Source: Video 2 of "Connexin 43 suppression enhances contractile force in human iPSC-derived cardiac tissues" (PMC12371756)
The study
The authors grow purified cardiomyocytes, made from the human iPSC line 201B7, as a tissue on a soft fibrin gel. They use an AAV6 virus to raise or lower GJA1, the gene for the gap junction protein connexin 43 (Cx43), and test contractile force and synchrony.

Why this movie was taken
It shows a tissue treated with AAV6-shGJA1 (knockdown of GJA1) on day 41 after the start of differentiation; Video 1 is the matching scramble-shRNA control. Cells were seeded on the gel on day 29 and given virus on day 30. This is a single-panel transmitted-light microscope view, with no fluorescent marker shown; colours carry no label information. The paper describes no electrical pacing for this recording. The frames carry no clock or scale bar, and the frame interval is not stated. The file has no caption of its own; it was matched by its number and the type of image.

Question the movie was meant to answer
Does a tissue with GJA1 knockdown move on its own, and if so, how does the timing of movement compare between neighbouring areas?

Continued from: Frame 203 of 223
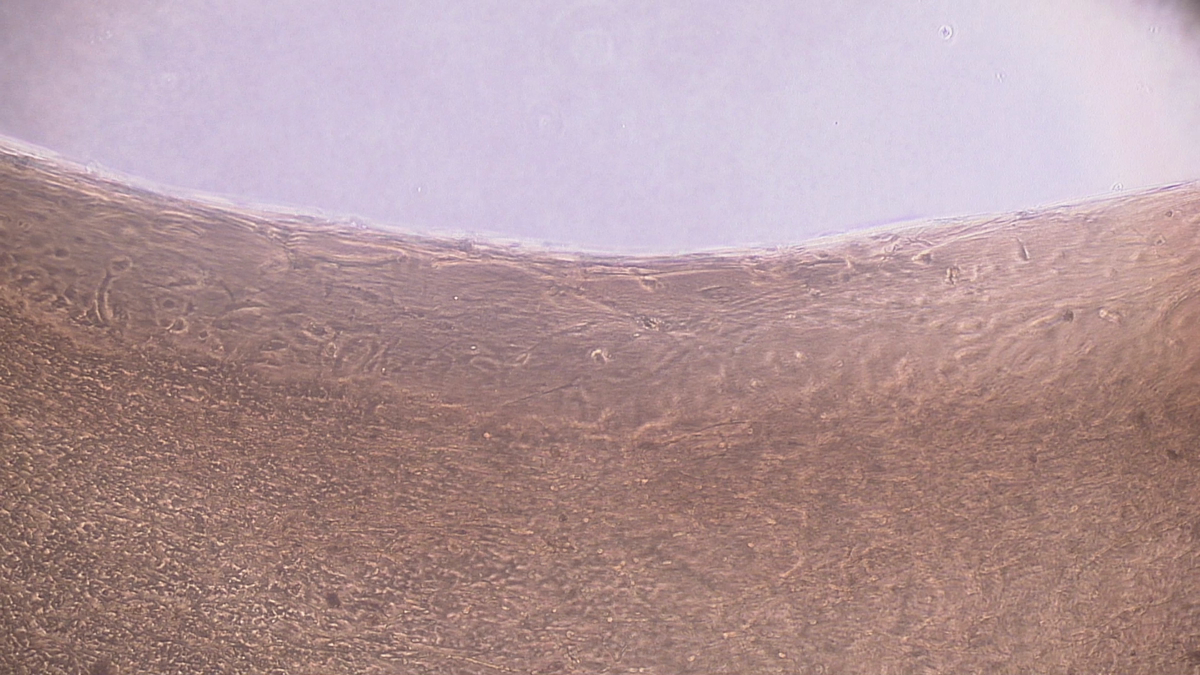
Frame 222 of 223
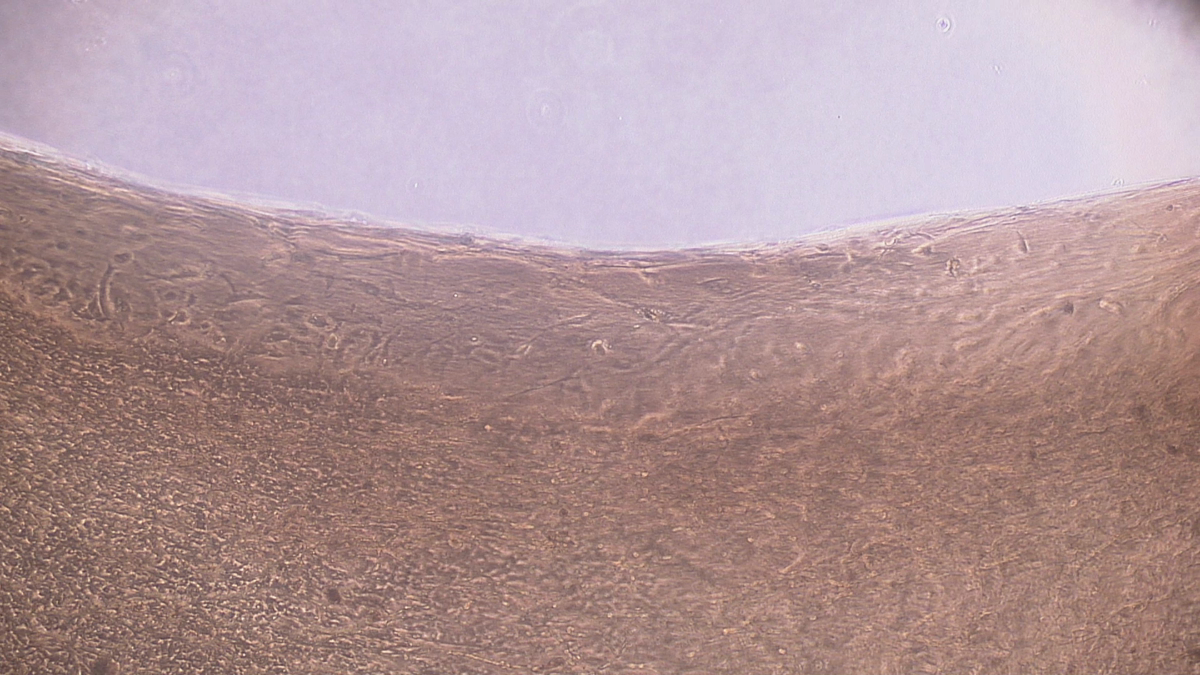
The knocked-down tissue finishes its third relaxation and returns to rest. The right-side patch ends its extra contraction at about frames 204 to 205, and the whole sheet then makes its second recoil toward the free edge, fastest at about frames 205 to 208. Because of the late twitch this recoil is staggered: the left side and deep layer are nearly home by about frame 206, the right margin about 3 frames later. That is several times the lag seen at the start of any beat. All areas settle by about frame 213 to 216, some 43 to 45 frames after onset, as in the second beat.

No area twitches in the still hold through frame 222, when the next beat would not yet be due.

In this field the knocked-down tissue beats spontaneously and nearly regularly. Main contractions are close to synchronous, but their order varies, and one neighbouring area fired late within the third beat. Remaining Cx43, other connexins or mechanical pull through the gel could each keep the main beats together. How much of the mistiming comes from Cx43 loss remains untested by this movie alone.

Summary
This cardiomyocyte sheet, on soft fibrin 11 days after GJA1 knockdown, contracts and relaxes spontaneously. Action potentials presumably trigger calcium release and sarcomere shortening, although neither voltage nor calcium is visible. The recording opens at the end of one contraction, which relaxes from about frame 6 and leaves the sheet at rest from about frames 40 to 54.

Three beats start within the recording, near frames 55, 113 and 170 to 171, about 58 and 57 frames apart. Each time, the sheet snaps inward within a few frames, holds near its limit, then returns more slowly and settles about 42 to 45 frames after onset. The return comes in two steps: it stalls with about a quarter of the displacement still held, then a second recoil follows. In the centre, the inner margin and the border of the dense layer move furthest, the free edge about three-quarters as far, and deep marks a little over half as far. The myocyte-rich layer therefore probably shortens actively, stretching a largely passive outer margin.

During the stall of the third beat, at about frames 200 to 203, a patch at the right side of the field contracts again while the left and centre relax. The tissue then rests through frame 222.

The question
Yes, the knocked-down tissue moves on its own, assuming no unreported pacing.

Neighbouring areas start each beat within a frame of each other, but not in a fixed order. In the first two beats the right leads the left by about 0.7 frame; in the third the deep layer leads the margin by about half a frame. Relaxation differs more: after the late local twitch, the right margin gets home about 3 frames after the left and the deep layer. So the main contractions are nearly synchronous, while a separate, mistimed contraction does occur.

In the scramble control movie (Video 1), beats come every 50.2 to 50.4 frames, the onset gradient is smaller (0.2 to 0.4 frame) and always in the same direction, relaxation is a single sweep, and no local twitch appears. That agrees with poorer coordination after knockdown, but it is one field per condition, the frame interval of neither is stated, gel pull can align weakly coupled areas, and residual Cx43 is not shown. Motion also need not follow voltage: in other human iPSC-cardiomyocyte sheets, contraction began at several sites while excitation spread one way [PMC7511828].

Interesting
1. The late twitch on the right opposes its neighbours and pulls marks past their resting sideways position. An afterdepolarisation, a second pacemaking focus or re-entry into early-recovered tissue could cause it. I am confident that it happened, and unsure why. Voltage or calcium mapping over a wider field, with Cx43 restored, would test these.

2. Relaxation has two steps in every beat here and in none of the control beats, and the right-hand dense layer holds its shortening during each stall. Late or repeated activation of part of the tissue seems likelier than slow fibrin, which would be expected to slow smoothly. I am sure of the time course, moderately sure that it is regional. Simultaneous calcium and motion recording would separate prolonged calcium from a second activation.

3. The order of activation shifted between the second and third beats, and the interval shortened by about one frame. Competition between pacemaking areas, eased by weak coupling, could do this. The shift is clear but rests on one beat. Longer recordings of many tissues, with onset maps per beat, would show whether knockdown makes the origin wander.

